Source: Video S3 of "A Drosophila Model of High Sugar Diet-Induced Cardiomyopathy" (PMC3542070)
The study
The authors feed adult Drosophila melanogaster diets with different sugar content after eclosion and test what diet, and genes in several metabolic and signalling pathways, do to the adult heart, a linear tube in the abdomen.

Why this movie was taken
It is one of a set of live heart recordings from wild type adults that differ in diet and age. This fly was fed a high-sucrose diet (1.0 M sucrose; the comparison diet has 0.15 M) for six weeks after eclosion. The wild type strain is probably w1118, but the caption does not name it. The heart was exposed by dissection and filmed with a high-speed camera. The image is a single grey-scale panel with no fluorescent marker or colour code. The methods give 100–140 frames per second for capture; the file has 751 frames, only about 191 distinct, so many are repeats and the real time per frame is uncertain. No clock or scale bar is shown.

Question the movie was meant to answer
How does the heart wall move over time in a fly of this age on this diet, in rhythm and in extent of movement?

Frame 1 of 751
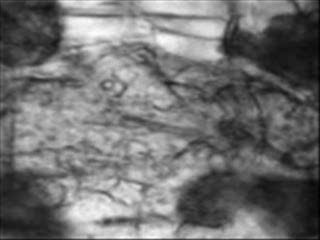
The adult fly heart is a tube of paired cardiomyocytes, one cell thick, along the dorsal midline of the abdomen. Circumferential myofibrils squeeze the lumen, ostia admit haemolymph, and internal valves help direct flow. Longitudinal fibres line the ventral side, while alary muscles and pericardial cells flank the tube. The beat is myogenic: calcium entry and release from the sarcoplasmic reticulum drive shortening, then calcium reuptake permits relaxation and refilling, so the exposed heart can keep beating after dissection.

Here, tissue density alone provides contrast. The heart probably runs lengthwise through the mottled central tissue, where oblique strands could be longitudinal muscle. The arched, denser bands toward one end may be circumferential fibres or a valve or ostial region; the dark masses alongside are probably pericardial cells, fat body or pigmented body wall. The wall edges are hard to separate from overlying tissue.

Six weeks of high sucrose adds a metabolic load to age. In flies, such diets can cause insulin resistance and fat accumulation, and ageing alone makes beating less regular. The recording tests whether this wall still shortens and relaxes fully and regularly. One still cannot distinguish diastole, systole or arrest, so the present contractile state remains open.

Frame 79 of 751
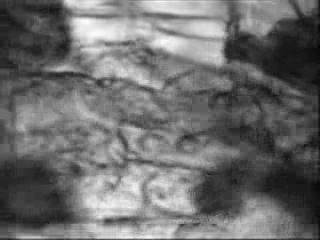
The heart is beating fast, and frame 1 was a relaxed, filled phase. The wall stays relaxed until about frame 11, then contracts strongly ten times, peaking near frames 15, 23, 29, 37, 43, 49, 59, 65, 71 and 79. In each beat both flanks move toward the midline and sharpen into long edges, while strands outside the tube barely move, so stage drift is unlikely. A wide gap remains between the edges, so the lumen does not appear to close.

Calcium release is probably shortening the circumferential myofibrils, and reuptake lets the wall recoil after every beat. Beats come only 6–10 frames apart, so recoil is cut short: the dark tissue pulled along the tube returns about two-thirds to four-fifths of the way before the next trigger. The cardiomyocytes therefore start each beat slightly underfilled, though excursion stays large. In several beats the wall farther from the arched bands moves first, which suggests a wave running toward the bands.

Spacing varies a little, most clearly with a longer gap before 59, but the uncertain time per frame forbids a rate. Neither age nor sugar can be blamed from one fly.

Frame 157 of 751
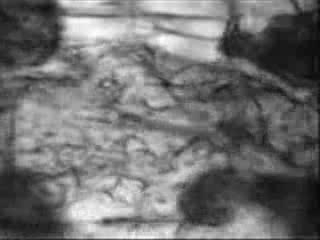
The heart keeps up its fast train with eight more strong contractions, near frames 87, 95, 103, 113, 123, 133, 143 and 153. Their spacing stretches from 8 frames to a steady 10, so the trigger is slowing slightly while the rhythm within this stretch is even. Each beat draws both flanks in as long edges, and by 157 the wall is recoiling from the last one.

Each shortening also tugs the neighbouring dark tissue along the tube by a similar amount, and relaxation lets it slide back, while the outer strands barely move. Longitudinal fibres or tethering by alary muscles probably add this axial pull to circumferential squeezing. About a fifth of the pull still remains at 157, so diastole is still being cut short by the fast pace. Prompt recoil nevertheless shows that calcium is cleared well enough to release the myofibrils.

The side of the tube farther from the arched bands both shortens and relaxes about one frame earlier than the side near them. A contraction wave travelling toward the bands would give this order, although tissue tethers could contribute to the lag.

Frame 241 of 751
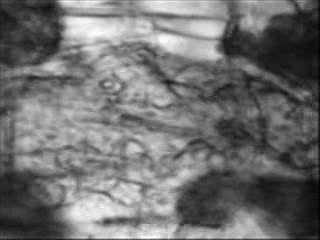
The fast train breaks down and the heart slips into a long diastole. Strong contractions come near frames 161 and 173, then only one more, near 203, so the spacing goes from 8 to 12 to 30 frames. After 203 the wall recoils by about 207 and does not beat again through 241, already the longest gap yet. The last contraction is as strong as those before it, so force has not faded; beats have become rarer.

In both quiet stretches the wall recoils quickly and then widens slowly, and tissue beside the tube creeps back to rest over some tens of frames. Probably the last cross-bridges detach and elastic tissue and filling finish opening a tube that the fast beats had kept short of full relaxation. The pause is therefore not a held contraction.

Slowing before stopping suggests a pacemaker that reaches threshold ever later, perhaps suppressed by the preceding fast train, or excitation that increasingly fails to reach this segment; the frames cannot separate these. The rhythm is now clearly irregular, though neither age nor sugar can be named as the cause.

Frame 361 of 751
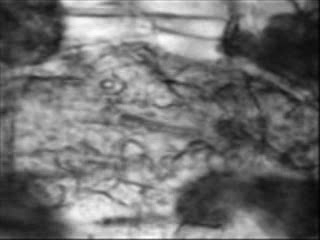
The heart stays in diastole apart from one faint, partial movement. Between frames 243 and 249 both flanks shift slightly, mainly where the tube lies away from the arched bands, and the dark tissue below is tugged about a tenth as far as in a full beat; everything has nearly settled back by 261. This could be an abortive contraction of a few cells, a beat blocked before it reached this segment, or a pull from a neighbouring part of the heart. It did not launch a full beat.

Afterwards the wall is still. It ends its slow settling by about 300 and keeps its position to 361, so the pause since the beat near 203 has lasted about 158 frames, some five times the longest earlier gap.

Without repeated twitching, this looks like quiescence rather than fibrillation or held contraction. The myofibrils remain released, so cytosolic calcium is probably low and no effective trigger is reaching this segment. Pacemaker failure or conduction block remain possible, as does a pause while the beat reverses direction, since adult flies alternate anterograde and retrograde beating (PMC12965717). Whether the heart can restart is still open.

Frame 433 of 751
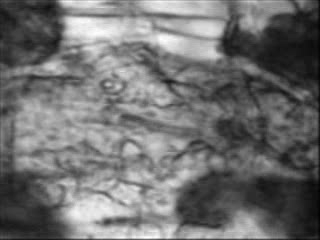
The heart remains arrested in diastole. No beat appears, so the pause since the contraction near 203 now spans about 230 frames, almost a third of the file and more than seven times the longest earlier gap. The flanks, the fibres crossing the tube and the neighbouring dark tissue all hold their relaxed positions, and the faint movement seen near 249 is not repeated.

The wall also shows no slow creep inward or outward: what movement there is stays below about one-fiftieth of a full beat's pull. The myofibrils are therefore probably neither building tone as calcium leaks back nor stretching further under filling. That steadiness fits a relaxed muscle awaiting a trigger better than gradual contracture. A lengthening silence makes a brief pause at beat reversal less likely, although the uncertain time per frame keeps it possible. Pacemaker silence and conduction block still look alike here, because neither a contraction starting elsewhere nor one stopping at this segment is visible.

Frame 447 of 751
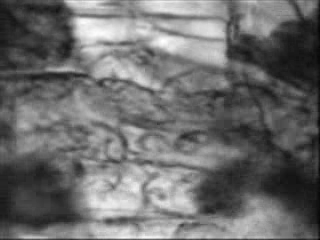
The heart restarts, so the long diastole was a reversible pause, not permanent arrest. The wall holds its relaxed position through frame 443, so about 240 frames have passed since the last full beat near 203. By 445 the wall is moving, and by 447 both flanks have drawn strongly toward the midline as long, sharp edges. Neighbouring dark tissue is pulled along the tube, while the outer strands stay almost fixed, as in earlier strong beats.

A trigger has evidently reached this segment again. Shortening this quick and strong after a long rest suggests that the sarcoplasmic reticulum had kept or refilled its calcium store and that the myofibrils still respond well. The fault therefore probably lies in pacing or conduction rather than in contractile failure.

At 445 the wall farther from the arched bands moves first, while the dark tissue near the bands is still almost at rest. The beats of the opening fast train had the same order, so the contraction wave probably still travels toward the bands. That makes the pause less likely to have been a reversal of beat direction, at least in this segment.

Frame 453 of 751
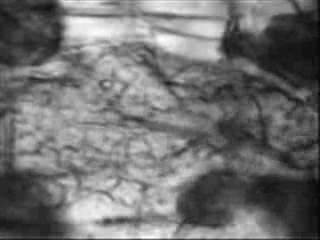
The heart relaxes straight after its restart beat, so the shortening at frame 447 was a brief twitch, not a contracture. By 449 the long flank edges are breaking up as the wall recoils, and by 451 the wall has spread outward into its broad, finely textured relaxed form, with slower settling through 453. The dark tissue nearest the arched bands is still strongly pulled at 449 and has mostly slid back by 451.

That tissue also began to move later than the far end at 445. A relaxation wave following the contraction wave toward the bands would explain both delays; later release of longitudinal fibres or passive tethering could add to the second.

Such prompt relaxation suggests that the cardiomyocytes still clear calcium quickly, mainly through SERCA pumping into the sarcoplasmic reticulum, and that elastic tissue and the alary muscles help reopen the tube. This further favours faulty pacing or conduction over failed relaxation. Whether regular beating has resumed remains open.

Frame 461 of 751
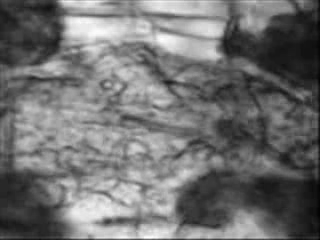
The heart stays in diastole after its restart beat, with no second shortening by frame 461. Both flanks keep their outward position and the neighbouring dark tissue is not pulled. The fibres inside the tube and the strands beside the lower dark masses still drift outward by a small, steadily shrinking amount from 453 to 461. This is probably the slow tail of relaxation, as the last cross-bridges detach and elastic tissue and the alary muscles settle the wall.

The cardiomyocytes therefore show no immediate after-contraction, which gives no sign of calcium overload re-exciting the muscle. About 14 frames have passed since the shortened state at 447, already longer than the 6–12 frames between beats in the opening train. The heart has thus not gone straight back to its fast rhythm, and this longer diastole lets the wall relax further than it could during the train. One beat cannot show whether the pacemaker has recovered a steady rhythm.

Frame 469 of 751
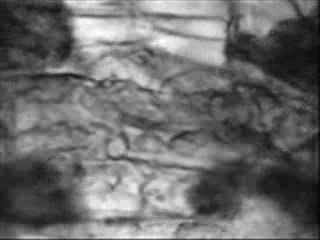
The heart beats again, about 22 frames after the restart beat at 447, so the restart was not a lone twitch. The wall is still relaxed at 467. By 469 both flanks have drawn toward the midline as long, sharp edges. The neighbouring dark tissue slides along the tube while the outer strands hardly move, and a wide gap still separates the flanks.

This spacing is two to three times that of the opening fast train, so the pacemaker may have restarted at a slower pace, or only some of its impulses may be reaching this segment. A fast run, a long silence and then slower beats would fit intermittent pacing or conduction, though two beats cannot establish a rhythm. Another strong beat after this interval suggests that the sarcoplasmic reticulum reloaded its calcium during diastole.

Shortening is already well developed two frames after rest, too fast at this sampling to test the wave direction suggested at 445.

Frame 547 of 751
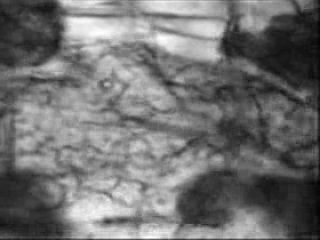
The heart settles into a slow, even rhythm. After the beat near 469 it contracts strongly near frames 493, 517 and 541, each 24 frames after the last, and is relaxed again at 547. No other beats fall between them. Pacing and conduction have therefore recovered regularity, but at less than half the rate of the opening train.

Each beat draws both flanks in and tugs the neighbouring dark tissue, then the wall recoils within a few frames and goes on settling until the next trigger. Diastole is now long enough for that tissue to return almost completely, unlike in the fast train. The mass farther from the arched bands is also pulled about 40% farther than it was then, and the mass near them slightly farther. Better filling or a fuller calcium store after the longer rest would each strengthen the beat, although the gap between the shortened flanks looks unchanged.

Full recoil each time argues against failed relaxation, and evenly spaced full-strength beats argue against failing contraction.

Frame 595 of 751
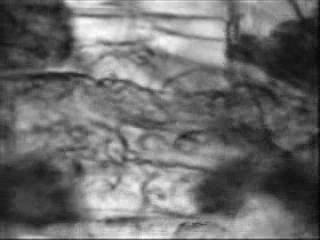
The heart keeps its slow rhythm, with strong contractions near frames 567 and 595 and full relaxation between them. The intervals since 541 are 26 and 28 frames, so the pace is easing slightly from the earlier 24, but no beat is missing and no second pause occurs. At 595 both flanks have drawn toward the midline as long, sharp edges, still well apart, while dark tissue beside the tube slides toward the arched bands and the outer strands stay put. The excursion matches the other beats since the restart, so the myofibrils show no obvious loss of force.

At 593 the wall farther from the arched bands is already drawing in while the dark tissue near them has barely moved, the same order as at 445. The wave therefore probably still runs toward the bands.

The gently lengthening intervals suggest that the pacemaker is taking slightly longer to reach threshold each time, although with two-frame sampling the trend is small. The muscle itself responds fully whenever it is triggered.

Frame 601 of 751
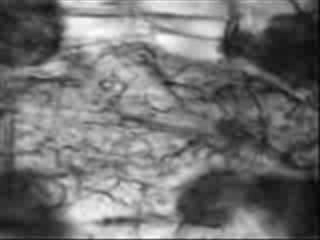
The heart relaxes at once, so the shortening at 595 was another brief twitch that reopened within about four frames, like the restart beat. By 597 the long flank edges have broken up as the wall spreads outward, while the dark mass beside the tube, nearest the arched bands, is still largely pulled. By 599 that mass has mostly returned and the wall has its broad relaxed form, with slower settling through 601.

This repeats the order seen at 449. The tissue near the bands also starts moving last in each beat, so the likeliest reading is one wave of contraction, then relaxation, passing toward the bands. Longitudinal fibres relaxing later, or tethered tissue following passively, could still add to the delay.

The cardiomyocytes still appear to clear calcium promptly, but this single relaxation adds nothing about rhythm.

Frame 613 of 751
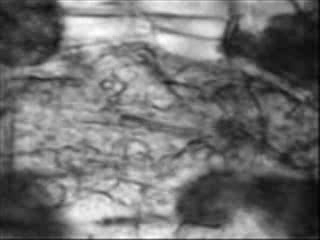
The heart rests in diastole through this interval, with the flanks held outward and the neighbouring dark tissue not pulled. Frequent sampling leaves little room for a hidden beat, since each twitch takes about four frames to reopen. The 18 frames since 595 are still shorter than the 22–28 between beats since the restart, so this is an ordinary refilling interval so far, not a second pause.

The fibres inside the tube keep settling outward by ever smaller steps, most of it before about 607. The same slow tail followed the restart beat, so it is probably the end of relaxation, as the last cross-bridges detach and elastic tissue takes up the load while the tube fills. No after-contraction appears, consistent with calcium staying low between triggers.

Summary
The adult fly heart is a myogenic tube. Calcium release shortens its circumferential myofibrils, and calcium reuptake, elastic recoil and probably the alary muscles reopen it. Here the heart began relaxed, then beat strongly in a fast train, with 20 contractions between about frames 15 and 173. Their spacing stretched from 6–10 to 10–12 frames. One more full beat came at 203, and the heart then rested in diastole until 445. The only movement in that pause was a faint one at 245–249, about a tenth of a beat. It restarted with a strong beat at 447 and kept a slow rhythm to the end: 469, 493, 517, 541, 567, 595, 627, 657, an early beat at 673, then 699 and 729. Every beat recoiled promptly, so contraction and relaxation still worked. Intermittent pacing or conduction is the likelier fault.

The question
The movie answers this well for rhythm and partly for extent. The wall moves in brief, strong twitches whose timing is very irregular: intervals of 6–12 file frames, then 30, then a pause of 244 (203–447), then 22–32, broken by one of 16 (657–673). Excursion stays large throughout. Both flanks draw in, the gap between them when shortened is similar before and after the pause, and the lumen does not appear to close. In the fast train relaxation is cut short by the next beat; in the slow rhythm it is nearly complete. In the companion three-week movies the heart beats steadily, every 10–12 file frames on low sucrose and every 12–18 on high sucrose, without pauses. Other work reports arrhythmia on high-sugar diets and with age (PMC10130661), but one fly cannot separate sugar from age. The missing clock and scale and uncertain relaxed wall edges prevent a rate, a pause in seconds or fractional shortening.

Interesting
First, the pause followed a fast, gradually slowing train, and the first beat after it was strong at once. Overdrive suppression of a pacemaker, or conduction that fails after fast beating, would fit. I am fairly confident that the muscle itself could still respond; electrical or optogenetic pacing during a pause, with GCaMP imaging along the whole heart, would distinguish a silent pacemaker from blocked conduction. The faint movement at 245–249 may be an abortive or blocked beat, but I am unsure.

Second, the side of the tube away from the arched bands contracts and relaxes about half a frame to one frame before the side near them, in the same order before and after the pause. A wave toward the bands is likely, which argues against the pause being a reversal of beat direction. Tethered tissue could add to the lag; calcium imaging at several segments would test this.

Third, beats after the pause pulled the far dark tissue about a third farther than those in the fast train. Longer filling or a fuller calcium store may strengthen each beat. The difference is clear, its cause is not; pacing at set intervals while measuring diameter and calcium would separate them.

